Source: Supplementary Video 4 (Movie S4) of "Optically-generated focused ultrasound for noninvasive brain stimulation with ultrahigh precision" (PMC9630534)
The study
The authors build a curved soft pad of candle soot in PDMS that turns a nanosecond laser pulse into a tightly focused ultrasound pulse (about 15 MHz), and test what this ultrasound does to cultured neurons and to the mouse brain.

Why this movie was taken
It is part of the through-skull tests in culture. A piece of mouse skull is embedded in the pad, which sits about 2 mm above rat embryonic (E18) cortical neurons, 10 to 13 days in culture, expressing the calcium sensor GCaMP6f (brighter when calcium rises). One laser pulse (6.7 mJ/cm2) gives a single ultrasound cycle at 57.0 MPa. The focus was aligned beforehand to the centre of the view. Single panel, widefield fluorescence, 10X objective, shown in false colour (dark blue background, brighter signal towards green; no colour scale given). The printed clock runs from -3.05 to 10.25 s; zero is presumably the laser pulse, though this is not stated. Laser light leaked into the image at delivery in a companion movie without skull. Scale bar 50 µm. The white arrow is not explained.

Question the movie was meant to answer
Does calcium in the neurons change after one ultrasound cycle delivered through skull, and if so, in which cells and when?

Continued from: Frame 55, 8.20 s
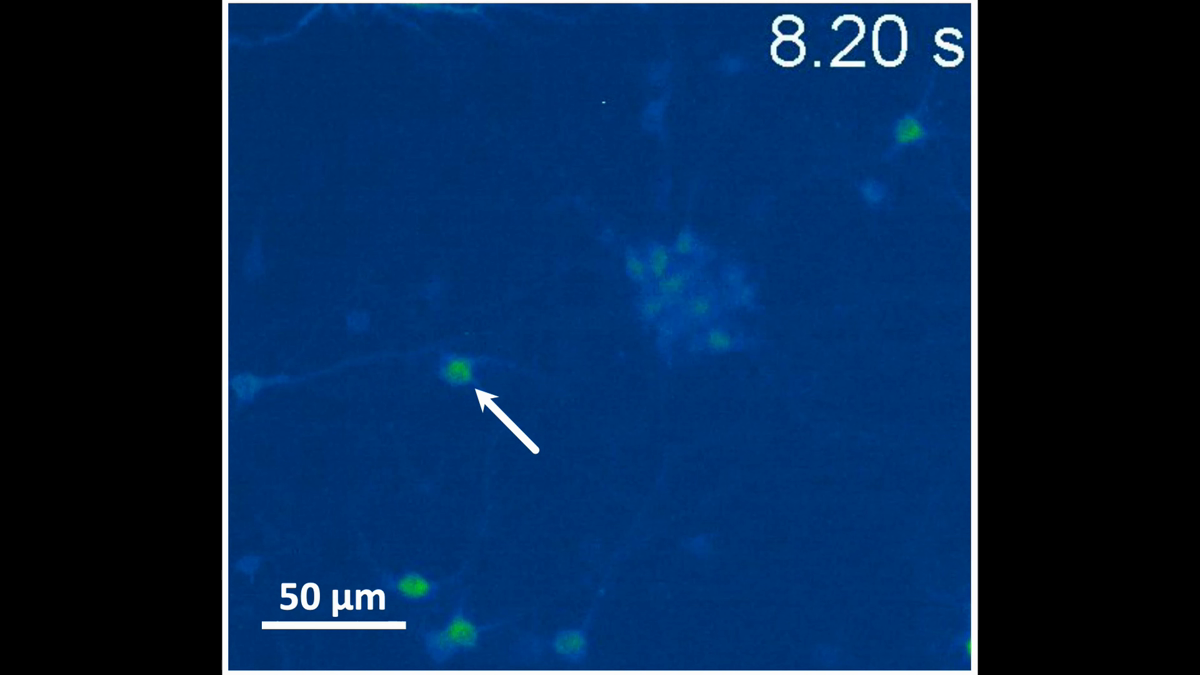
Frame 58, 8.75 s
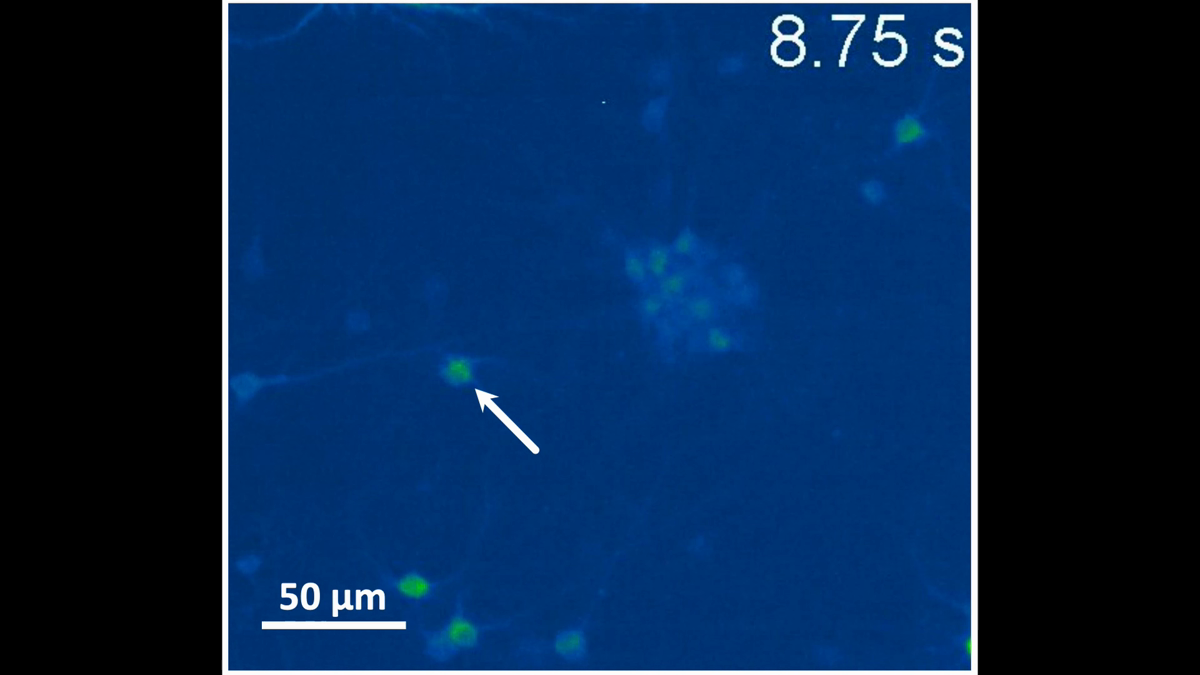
The arrowed neuron is still slowly clearing calcium. Over this half-second its strongest signal shrinks slightly and its lower edge dims, while the neurites stay barely above background. Removal therefore still exceeds entry or store release. The neighbour's long neurite passing close by keeps its signal, so the dimming belongs to the arrowed cell and not to the whole field.

The second and third neurons also dim a little more toward rest, which fits the end of their last rises. The clump's somata vary up and down without a trend.

The bright cell at the margin of the view, far from the arrowed neuron, may be starting to take up calcium: its soma and a faint neurite both become more distinct at 8.75 s. A soma and neurite changing together favour a real onset over flicker, although it is so far a single frame. This cell also rose when the second neuron did, at about 3.4 to 3.75 s.

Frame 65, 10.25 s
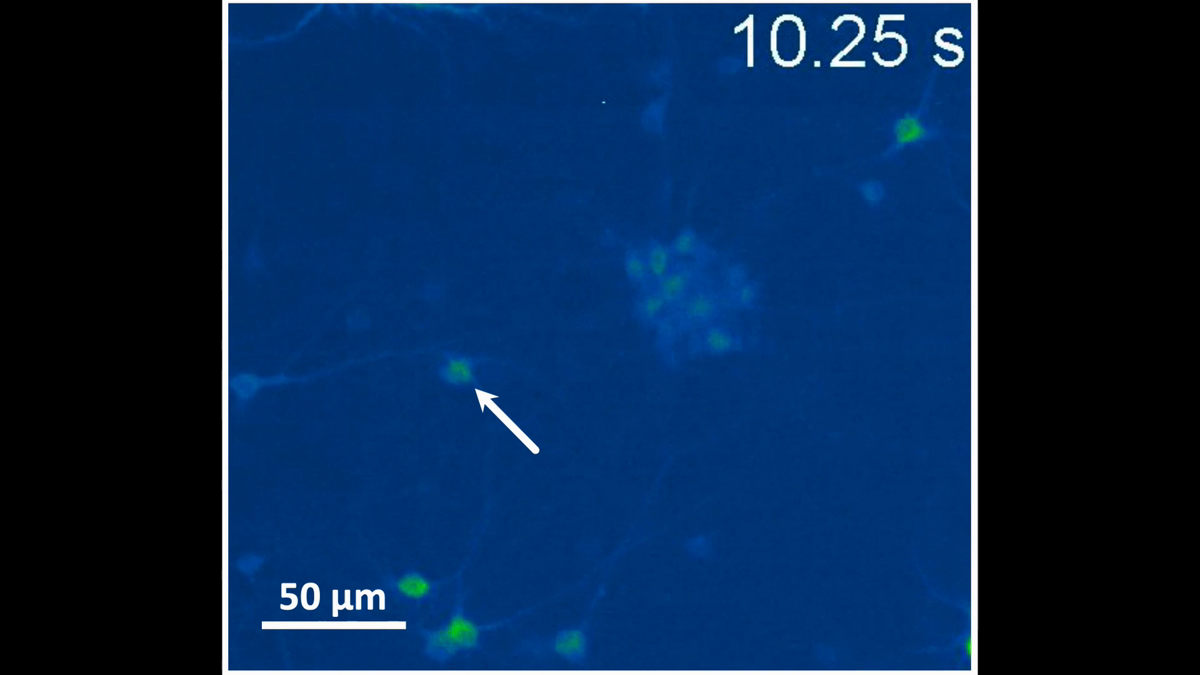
A group of cells loads calcium together again, while the arrowed neuron only continues clearing. The bright cell at the margin rises by 9.00 s; the second neuron follows at 9.45 s and is clearly brighter by 9.60 to 9.85 s, its upright and long processes reappearing. A bright soma about 40 µm from it and, weakly, the faint soma about 105 µm from the arrowed cell rise with it. The second neuron, the margin cell and that faint soma also rose together between about 3.4 and 4.0 s, so they probably share synaptic drive that recurs after about 5.6 s without a second pulse.

The third neuron brightens slightly from 9.45 s and more sharply at 10.25 s, in line with its repeated rises since before the pulse. One small soma at the clump's edge brightens from 9.45 s; the rest of the clump does not.

The arrowed soma dims clearly but keeps about a fifth of its peak gain at the movie's end. Unlike its neighbours it rises only once, just after the pulse, and by far the most. That makes it the best candidate for an ultrasound effect, though one trial in a spontaneously active culture cannot prove cause.

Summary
Cultured cortical neurons keep cytosolic calcium low by pumping it out or into stores, so opened channels or a torn membrane let it rush in and GCaMP6f brightens. Before the pulse the arrowed neuron and the central clump are at rest, but the culture is not silent: the bright third neuron rises at -1.80 s, a faint soma rises at -0.40 s, and the second neuron and two faint somata are dimming from earlier activity. At 0.00 s the pulse arrives, and leaked laser light hides the first response. The arrowed neuron is already brighter at 0.25 s, climbs steeply, and peaks at about 1.7 to 1.9 s, with its neurites brightening too, probably because spikes open voltage-gated channels throughout the cell. It then clears slowly, neurites first; its soma loses half its gain by about 6.25 s and keeps about a fifth at 10.25 s. Smaller rises occur in other cells: a long neurite from 0.25 s, faint somata at 0.45 and about 1.1 to 1.25 s, a group including the second neuron at about 3.4 to 4.0 s and again at 9.0 to 9.85 s, and the third neuron repeatedly. The clump does not respond, apart from one soma at its edge near the end.

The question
Partly. Calcium rises strongly in one neuron, the arrowed cell, about 50 µm from the expected focus: steady and faint for 3 s before the pulse, clearly raised at 0.25 s, highest at 1.7 to 1.9 s and still raised at 10.25 s. Its timing, its size and the absence of any other rise in it support an ultrasound effect. In the companion movie without skull, several neurons near the centre also rise by the first frame after the flash and take seconds to clear. The long neurite and the faint soma about 77 µm away also brighten within half a second and could be weaker responses. The faint somata and the second and third neurons rise more than once, or were active before the pulse, so they are poor evidence for direct stimulation. One trial, a 3 s baseline and no sham pulse cannot exclude coincidence or an effect of the laser light. The movie cannot show how calcium enters, and the flash hides the exact onset.

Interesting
1. One neuron responds strongly while the clump, no farther from the expected focus, does not. Cells may differ in channels, excitability or adhesion, or skull may shift the focus. The difference is clear here; its cause is unknown. Test: repeat pulses, map the pressure field behind skull, and move the focus between cells.

2. The arrowed neuron climbs for nearly two seconds and clears for more than eight. Prolonged firing, a resealing tear or calcium cycling through stores could explain this. With longer, low-frequency ultrasound, cultured neurons needed external calcium and stores played little part (PMC8789820). The slowness is certain; the mechanism here is not. Test: record voltage, block spikes with tetrodotoxin, remove external calcium, empty stores with thapsigargin, and add propidium iodide to detect tears.

3. Background firing is varied: the third neuron rises every one to three seconds or so, the second neuron's group repeats after about 5.6 s, and two faint somata repeat after 5 to 6 s. That some of this predates the pulse is clear; whether the pulse changed its rate or timing is not. Test: record for minutes before and after real and sham pulses, with and without glutamate receptor blockers.

